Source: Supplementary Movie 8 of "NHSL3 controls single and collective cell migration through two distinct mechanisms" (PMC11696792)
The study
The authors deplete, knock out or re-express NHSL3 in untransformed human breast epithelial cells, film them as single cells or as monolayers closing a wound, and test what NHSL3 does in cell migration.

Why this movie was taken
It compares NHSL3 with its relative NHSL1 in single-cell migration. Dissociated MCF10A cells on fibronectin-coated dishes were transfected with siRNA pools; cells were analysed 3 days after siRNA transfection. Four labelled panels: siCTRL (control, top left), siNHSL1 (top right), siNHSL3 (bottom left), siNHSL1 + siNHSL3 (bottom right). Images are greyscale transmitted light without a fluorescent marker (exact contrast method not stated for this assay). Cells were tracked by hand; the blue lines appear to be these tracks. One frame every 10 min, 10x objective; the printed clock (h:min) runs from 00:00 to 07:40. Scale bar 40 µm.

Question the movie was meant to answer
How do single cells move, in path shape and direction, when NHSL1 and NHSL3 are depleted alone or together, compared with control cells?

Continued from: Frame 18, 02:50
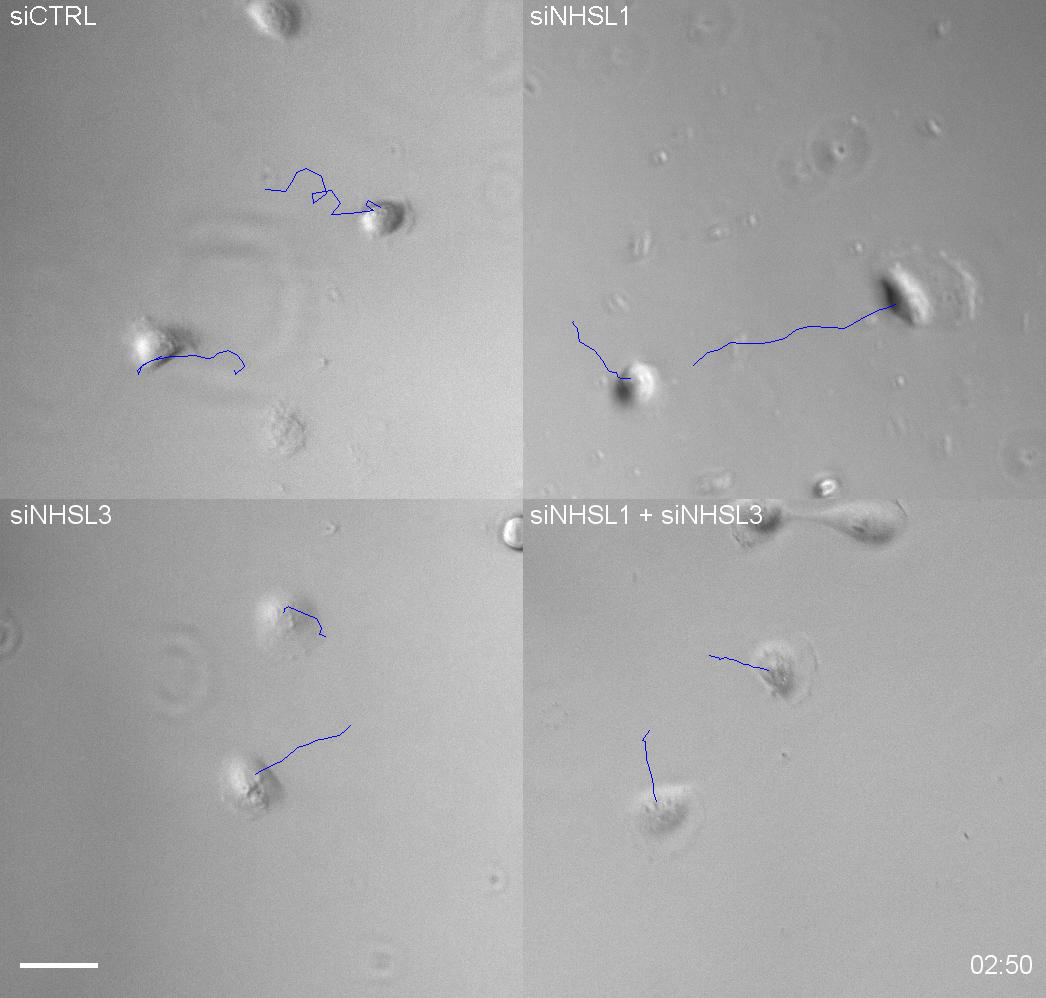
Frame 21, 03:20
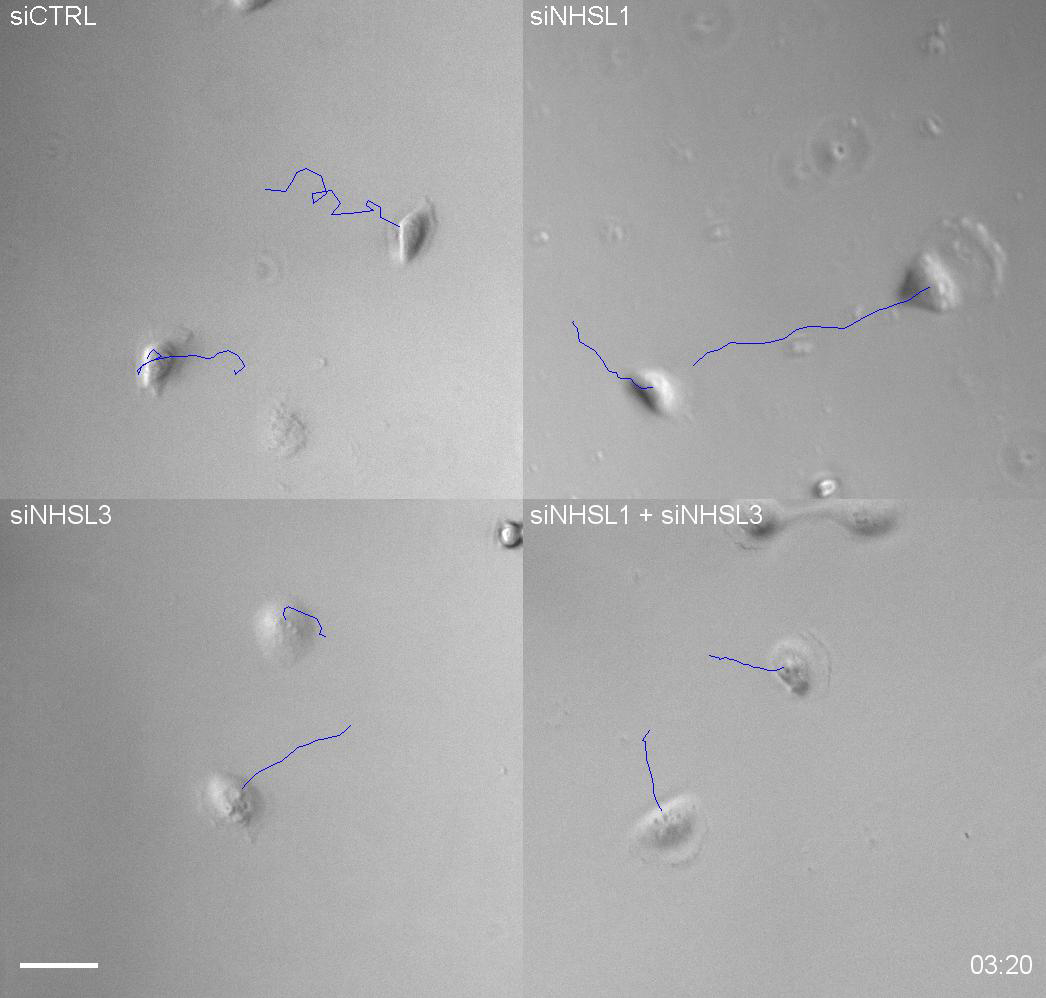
The NHSL1-depleted cells are now both polarised. The fast one drew its broadside body into a wedge and advanced about 19 µm behind a ruffled arc that gathered on one flank, with its path bending gently that way; this again looks like steering by redistributing actin assembly within one front. Its previously compact neighbour stretched out a taper, then by 03:10 lay obliquely behind a thin margin and travelled about 12 µm, so it has probably begun to stabilise a leading edge.

The upper control cell regained direction, moving about 14 µm as it elongated across its path. The lower one gained little ground, but not by jittering: its body traced three sides of a loop about 10 µm across, turning the same way by close to a right angle every 10 min. Its leading edge is therefore probably being handed round the cell margin in sequence, although small protrusions at opposite ends now show that more than one site is active.

One NHSL3-depleted cell curved onward by about 10 µm; the other moved about 4 µm. The doubly depleted cells advanced about 5–7 µm, each behind a smooth, fan-shaped lamella: slow but more stably polarised than before. Their untracked neighbour remains bridged, without separating.

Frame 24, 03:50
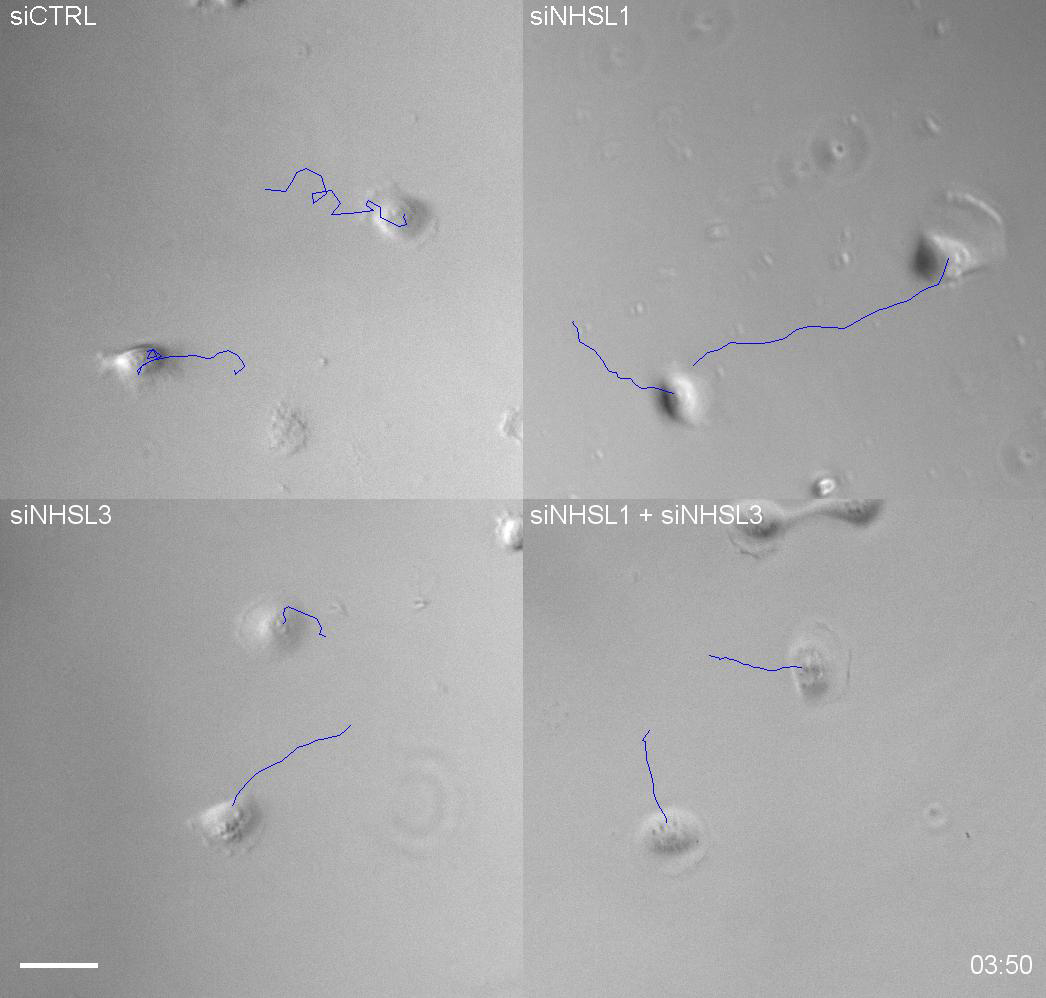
The fast NHSL1-depleted cell has made its sharpest turn so far, yet it kept its lamella. Its ruffled edge stopped gaining ground along the old heading and extended about 13 µm from one flank. The body had already swung toward that flank by 03:30, moved with it until 03:40, then compacted and nearly stopped, covering about 14 µm in all. The drawn path trails the cell body by up to one frame, so its later kink does not show the front turning first: lamella and body realigned together within about 20 min, which fits steering by redistributed actin assembly but does not prove which led. Its neighbour held its new heading for about 12 µm, now broadside, so its polarity looks established.

The controls kept moving their fronts. The upper one gained only about 6 µm and spread into a disc with thin margin around most of its edge. The lower one rounded up, then put out a rough-tipped process within 10 min, while its body carried on round the same small loop in the same direction, so its knot is being built by circling.

One NHSL3-depleted cell curved onward by about 11 µm; the other moved about 3 µm. The doubly depleted cells advanced about 9 and 6 µm, body and lamella together in the faster one: slow but directed. Their untracked neighbour remains bridged.

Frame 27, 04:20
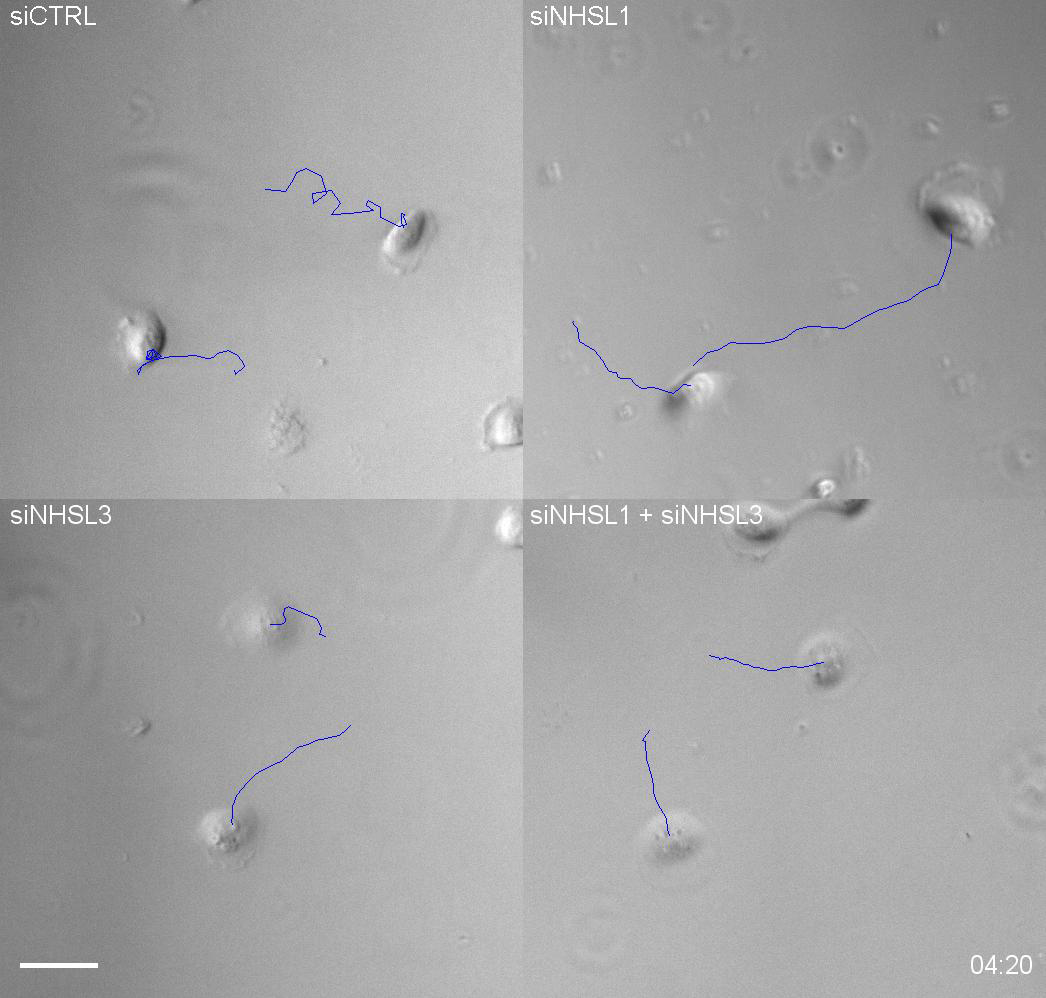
The fast NHSL1-depleted cell has consolidated its turn by drawing its body up to a front that was already in place. The body barely moved in the first 10 min, then advanced about 20 µm in all, while the ruffled arc gained only about 14 µm, so the lamella shortened. Rear contraction and adhesion release probably caught up with protrusion, again without loss of the front. Its neighbour put out a taper and withdrew it within 10 min, then bent its path and gained about 10 µm behind a thin margin; its front is less settled than I judged last time.

The controls rebuilt their polarity. The upper cell's disc collapsed to an elongated body with a margin on one side. The lower one sprouted several rough protrusions at 04:10, then rounded up by 04:20 at the far side of its knot. Throughout, its body kept turning the same way by about 75–85° every 10 min, so it has now made roughly two and a half loops since 02:40, each lasting about 40 min. A protrusive site that travels round the margin, as actin waves do in other cells, explains this better than rival fronts forming at random.

One NHSL3-depleted cell curved onward by about 10 µm; the other turned and moved about 6 µm. The doubly depleted cells held their headings for about 11 and 7 µm behind smooth lamellae.

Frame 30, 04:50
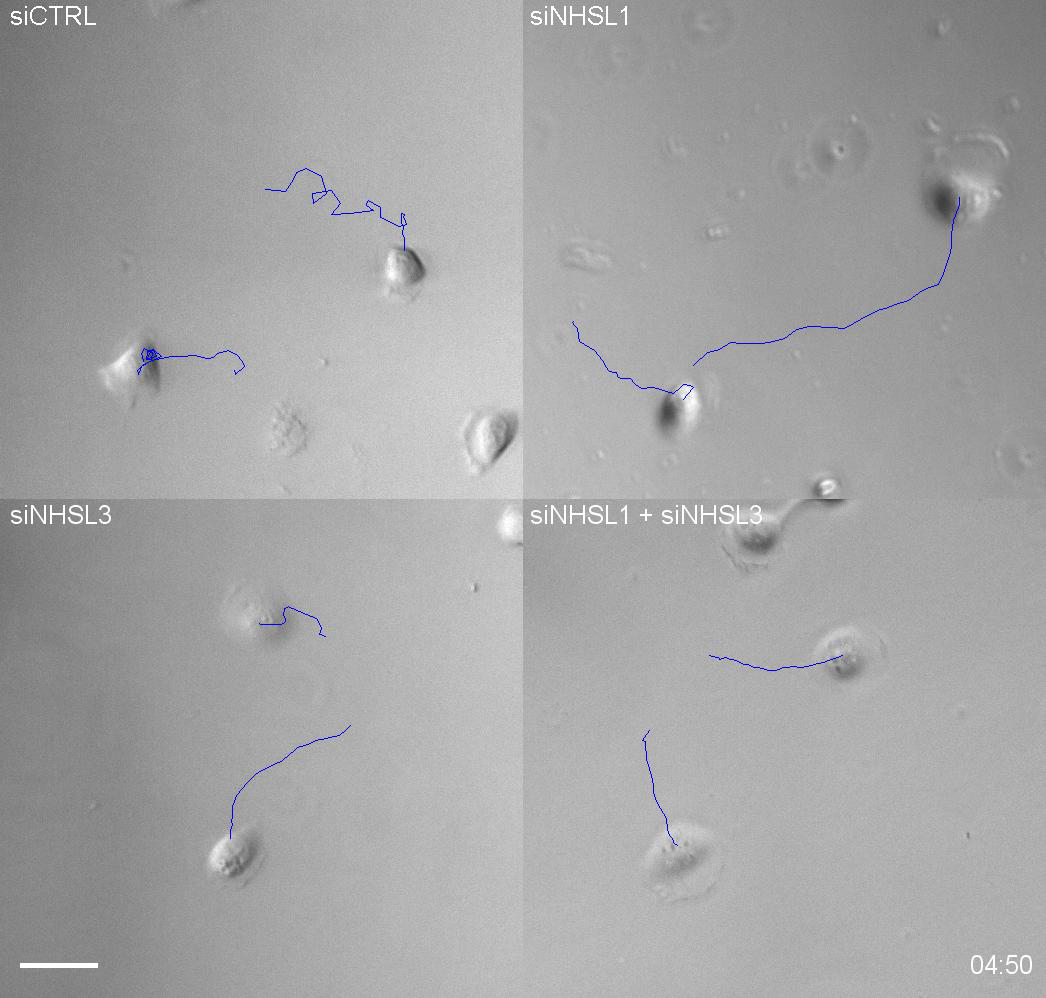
The NHSL1-depleted cells now diverge: the fast one keeps renewing a single front, while its neighbour loses its own. By 04:30 the fast cell had drawn its rear to a point behind a spreading fan; the rear was then pulled in, and by 04:50 a ruffled arc lay ahead of a compact body. Its body advanced only about 10 µm, nearly all in the first 10 min, while the arc gained about 13 µm, so protrusion continued as the body paused. Both stayed on the new heading, so the sharp turn was a lasting change of polarity. Its neighbour withdrew its taper, hooked back by about 8 µm and compacted, so NHSL1 depletion does not guarantee a stable front.

The upper control cell moved about 16 µm toward its margin before compacting, so that side did become the front. The lower one broke its circling: after one more turn in the same sense it stretched out one long process by 04:40, turned the other way and broadened around that process, still beside its knot. A single protrusion large enough to hold on may have interrupted the circulating front.

One NHSL3-depleted cell advanced about 7 µm and the other about 5 µm. The doubly depleted cells gained about 10 and 7 µm, ending behind wide, smooth lamellae; the faster one's margin was ruffled in between without costing it direction.

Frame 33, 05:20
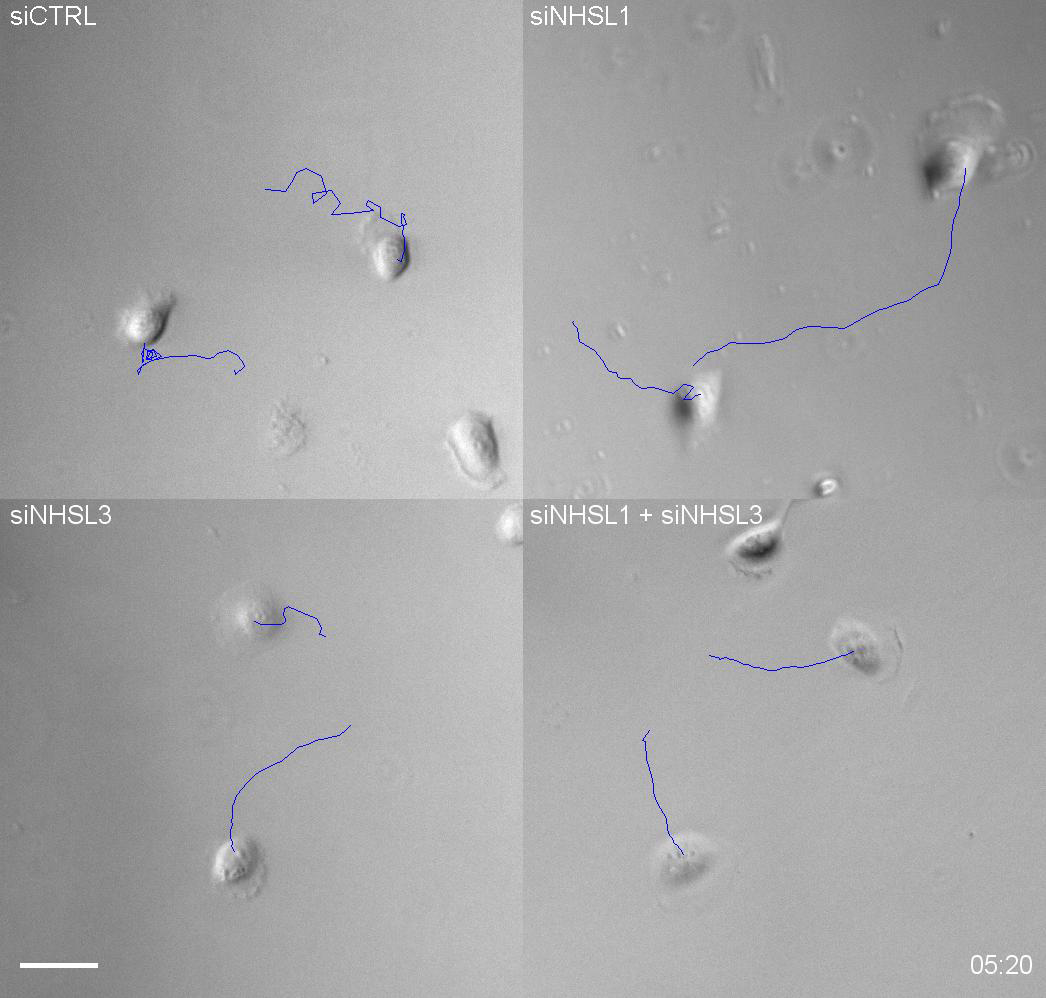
The fast NHSL1-depleted cell still travels by remodelling one front. By 05:00 its body drew out toward one flank; this pull did not become a new heading, and by 05:20 a compact body followed a broad ruffled lamella. The ruffle advanced about 20 µm and the tracked point about 15 µm, so branched actin assembly probably stayed dominant there. Its neighbour zigzagged through about 5 µm and became broadside with pointed ends.

Both controls repolarised. The lower cell withdrew its long process, then moved about 25 µm out of its knot on a new heading, now bearing a tapered process on another side. The upper cell backed up by about 10 µm with a thin margin on its former rear.

One NHSL3-depleted cell moved about 6 µm, its crescent lamella shifting to one flank; the other moved about 3 µm. The doubly depleted cells each kept their heading for about 6 µm. In their untracked neighbour, the bridge thinned toward a strand as its far end passed out of view beyond the panel edge, leaving one cell body visible; whether the two ends separated can no longer be followed.

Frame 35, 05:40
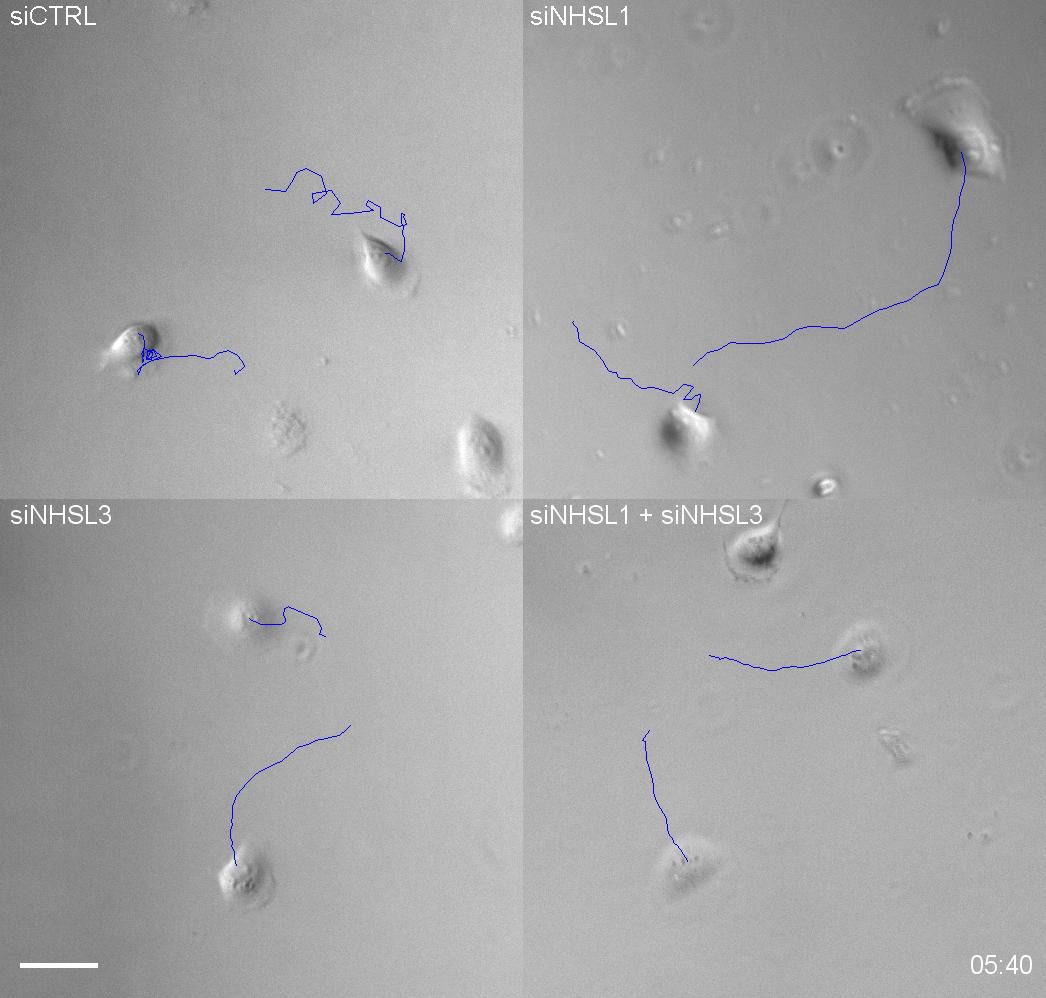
The fast NHSL1-depleted cell has slowed while spreading its front instead of following it up. Its compact body drew out obliquely, leaving a pointed trailing corner, and its ruffled lamella became a wider, smoother fan. Front and tracked point each gained only about 10 µm, so rear adhesions are probably holding again, but the heading held. Its neighbour compacted and turned away from its zigzag, moving about 9 µm.

Both controls changed polarity again. The lower one lost its tapered process, put out a rough fringe on the opposite flank by 05:30, then backed up by roughly 10 µm behind a new process there; its escape from the knot was therefore not a lasting heading. The upper one moved about 9 µm toward the margin on its former rear, then showed a thin margin on the other side.

One NHSL3-depleted cell kept going for about 8 µm, despite a lobe at its rear that was gone within 10 min; the other crept about 3 µm. The doubly depleted cells slowed to about 3–4 µm each without turning, so their direction persists even when travel falters.

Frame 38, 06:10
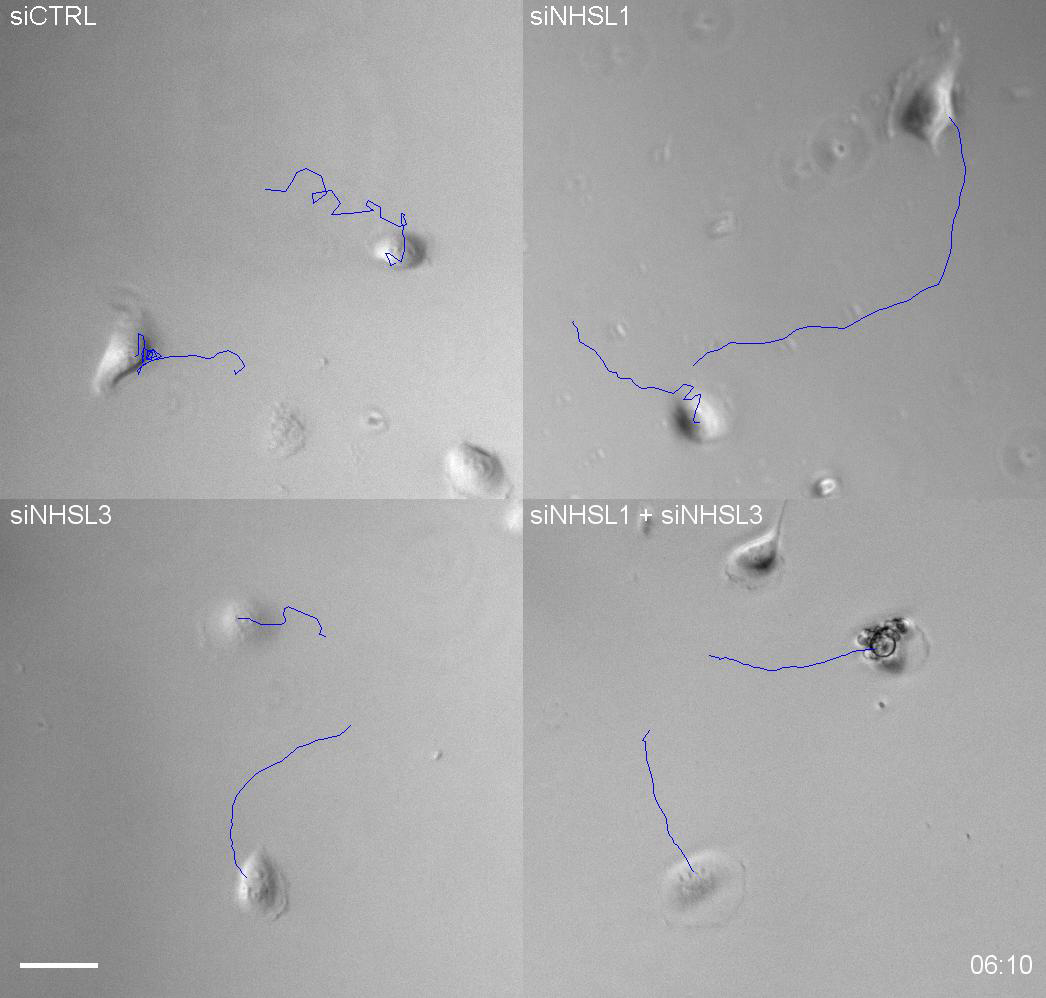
The fast NHSL1-depleted cell is starting to divide its single front. Its body caught up by 06:00 as the lamella shortened, then by 06:10 the cell had a long ruffled extension along the old heading and a second thin margin on one flank. The tracked point advanced about 19 µm and bent toward that flank, so actin assembly has probably spread to two competing sites. Its neighbour elongated into a spindle, then compacted, gaining about 6 µm.

The lower control cell stretched between its process and a new broad ruffle at the opposite end, while its tracked position fell back to the knot. The upper one rounded up and jittered.

The NHSL3-depleted cells moved about 6–7 µm each; the more persistent one turned gently behind a lateral lamella. The doubly depleted cells kept their headings for 5–7 µm, one spreading into a thin-edged disc. Dark, vesicle-like bodies appeared on the other within 10 min; its intact lamella favours settled debris, though sudden blebbing from cell death remains possible.

